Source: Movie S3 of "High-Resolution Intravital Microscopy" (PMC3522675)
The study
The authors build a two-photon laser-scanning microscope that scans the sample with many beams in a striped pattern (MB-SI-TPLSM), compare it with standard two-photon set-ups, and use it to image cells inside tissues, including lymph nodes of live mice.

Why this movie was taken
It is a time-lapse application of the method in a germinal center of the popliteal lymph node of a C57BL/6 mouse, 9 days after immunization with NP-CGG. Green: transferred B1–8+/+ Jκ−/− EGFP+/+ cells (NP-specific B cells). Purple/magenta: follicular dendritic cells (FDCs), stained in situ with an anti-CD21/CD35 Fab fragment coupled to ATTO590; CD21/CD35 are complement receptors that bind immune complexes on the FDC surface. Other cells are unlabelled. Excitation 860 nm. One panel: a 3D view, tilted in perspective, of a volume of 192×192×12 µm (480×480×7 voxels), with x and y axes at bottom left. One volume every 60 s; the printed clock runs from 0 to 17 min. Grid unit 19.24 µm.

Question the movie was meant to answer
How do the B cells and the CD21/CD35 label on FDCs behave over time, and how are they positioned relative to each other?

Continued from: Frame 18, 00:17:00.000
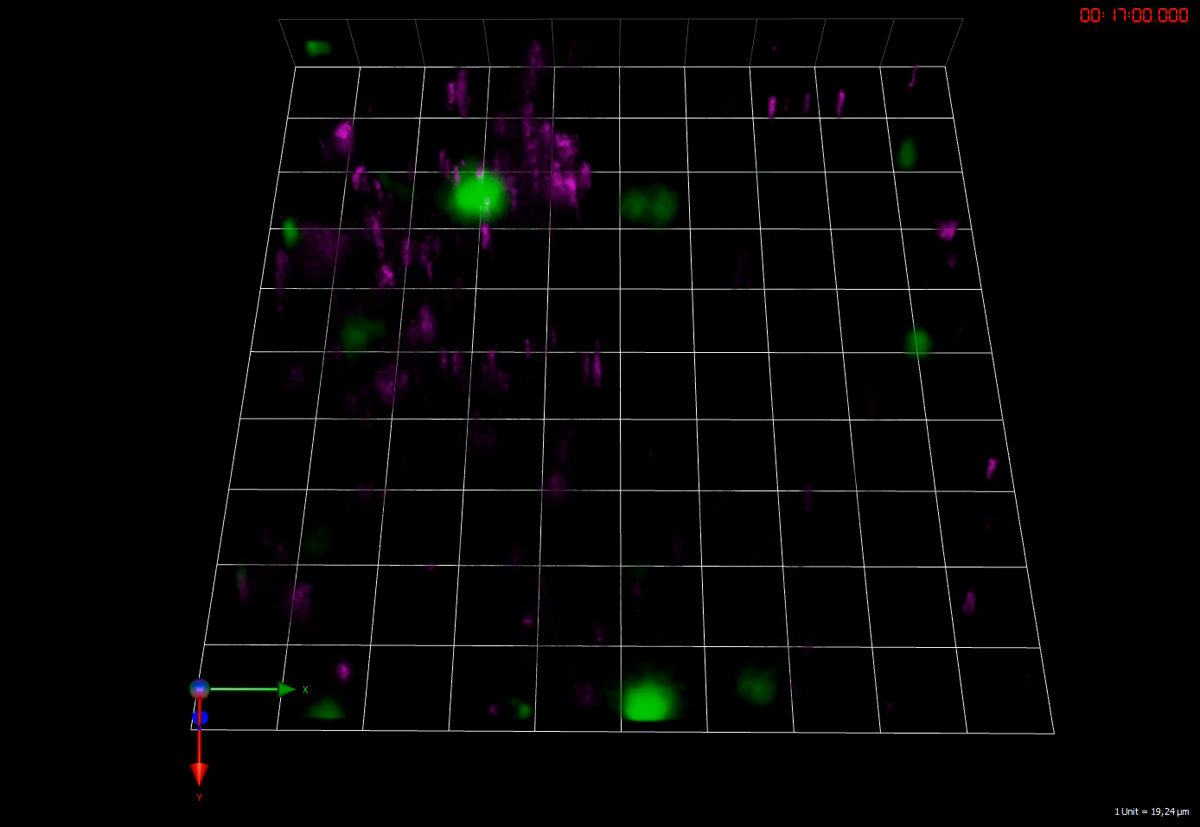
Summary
In a germinal center, follicular dendritic cells (FDCs) display immune complexes through CD21/CD35, and B cells normally crawl among their processes to collect antigen. Here about twenty EGFP-positive B cells lay in and beside a patchy FDC network. Over 17 minutes most changed shape but kept their lateral positions to within a few µm; one toward the upper right stretched from 12 to nearly 20 µm, shifted about 5–6 µm and faded by 13. A cell near the right edge brightened from 1 to 3 minutes and nearly vanished at 4; by 9 the left-edge bridge had broken. From 4 minutes to the end one cell brightened and stayed beside the large FDC patch. A faint signal already occupied that spot from the start, so it may have been there throughout and risen into view.

The FDC network did not stay constant. Its label fell by about two thirds in three minutes, recovered only in the large left-hand patch and was almost gone from the central, right-hand and near regions by 12. Even the large patch lost its lower part while its rim brightened. Most B cells present at the start also faded in place, total EGFP falling by about half, while two grew bright. Slow, uneven drift in depth probably explains much of the entering and leaving.

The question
The movie answers partly. B cells mostly lingered and remodelled, with little sustained lateral travel; the corner cell opposite the large patch stayed in place from 0 to 12 minutes, then collapsed to a thin remnant within one minute. CD21/CD35 formed patches whose puncta flickered; the left-hand network persisted, while the rest faded. B cells lay beside, among and away from the label. The clearest prolonged proximity is at the large patch, from 4 to 17 minutes; the near-edge cell's CD21/CD35 spot was separated by 9. The thin volume and one-minute interval cannot prove contact, measure movement in depth or show antigen transfer.

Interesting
First, the B cell at the large patch stayed for at least 13 minutes, and a close-up of the same region shows it still there at 19. It is about 14 µm across here and smaller in the close-up, so a single activated cell is enough. I am fairly sure of the stay, unsure of engagement. Deeper stacks, a membrane marker and a calcium reporter would test this.

Second, B cells travelled less than expected. Published two-photon data give a motility coefficient near 21 µm²/min, and models built on such data use a mean speed of 7.5 µm/min [PMC5165234]; random walkers like that would spread tens of µm in 17 minutes. Long sampling intervals lower measured speed, and fast cells leave a 12 µm slab, which favours seeing slow ones. Still, the cells that stayed could be confined or pausing, or the tissue could be in poor condition. Tracking in thicker volumes, with temperature monitored and non-specific B cells as controls, would help.

Third, CD21/CD35 faded on the right yet recovered on the left. Uneven tissue drift in depth is likeliest, since at 13 minutes one B cell collapsed as another doubled. Bleaching cannot restore label; it may add to the fade. Receptor uptake is possible, as FDCs cycle immune complexes through internal vesicles [PMC8072117]. A stable second FDC or stromal reporter, collagen signal as a depth reference and a full stack afterwards would separate these.

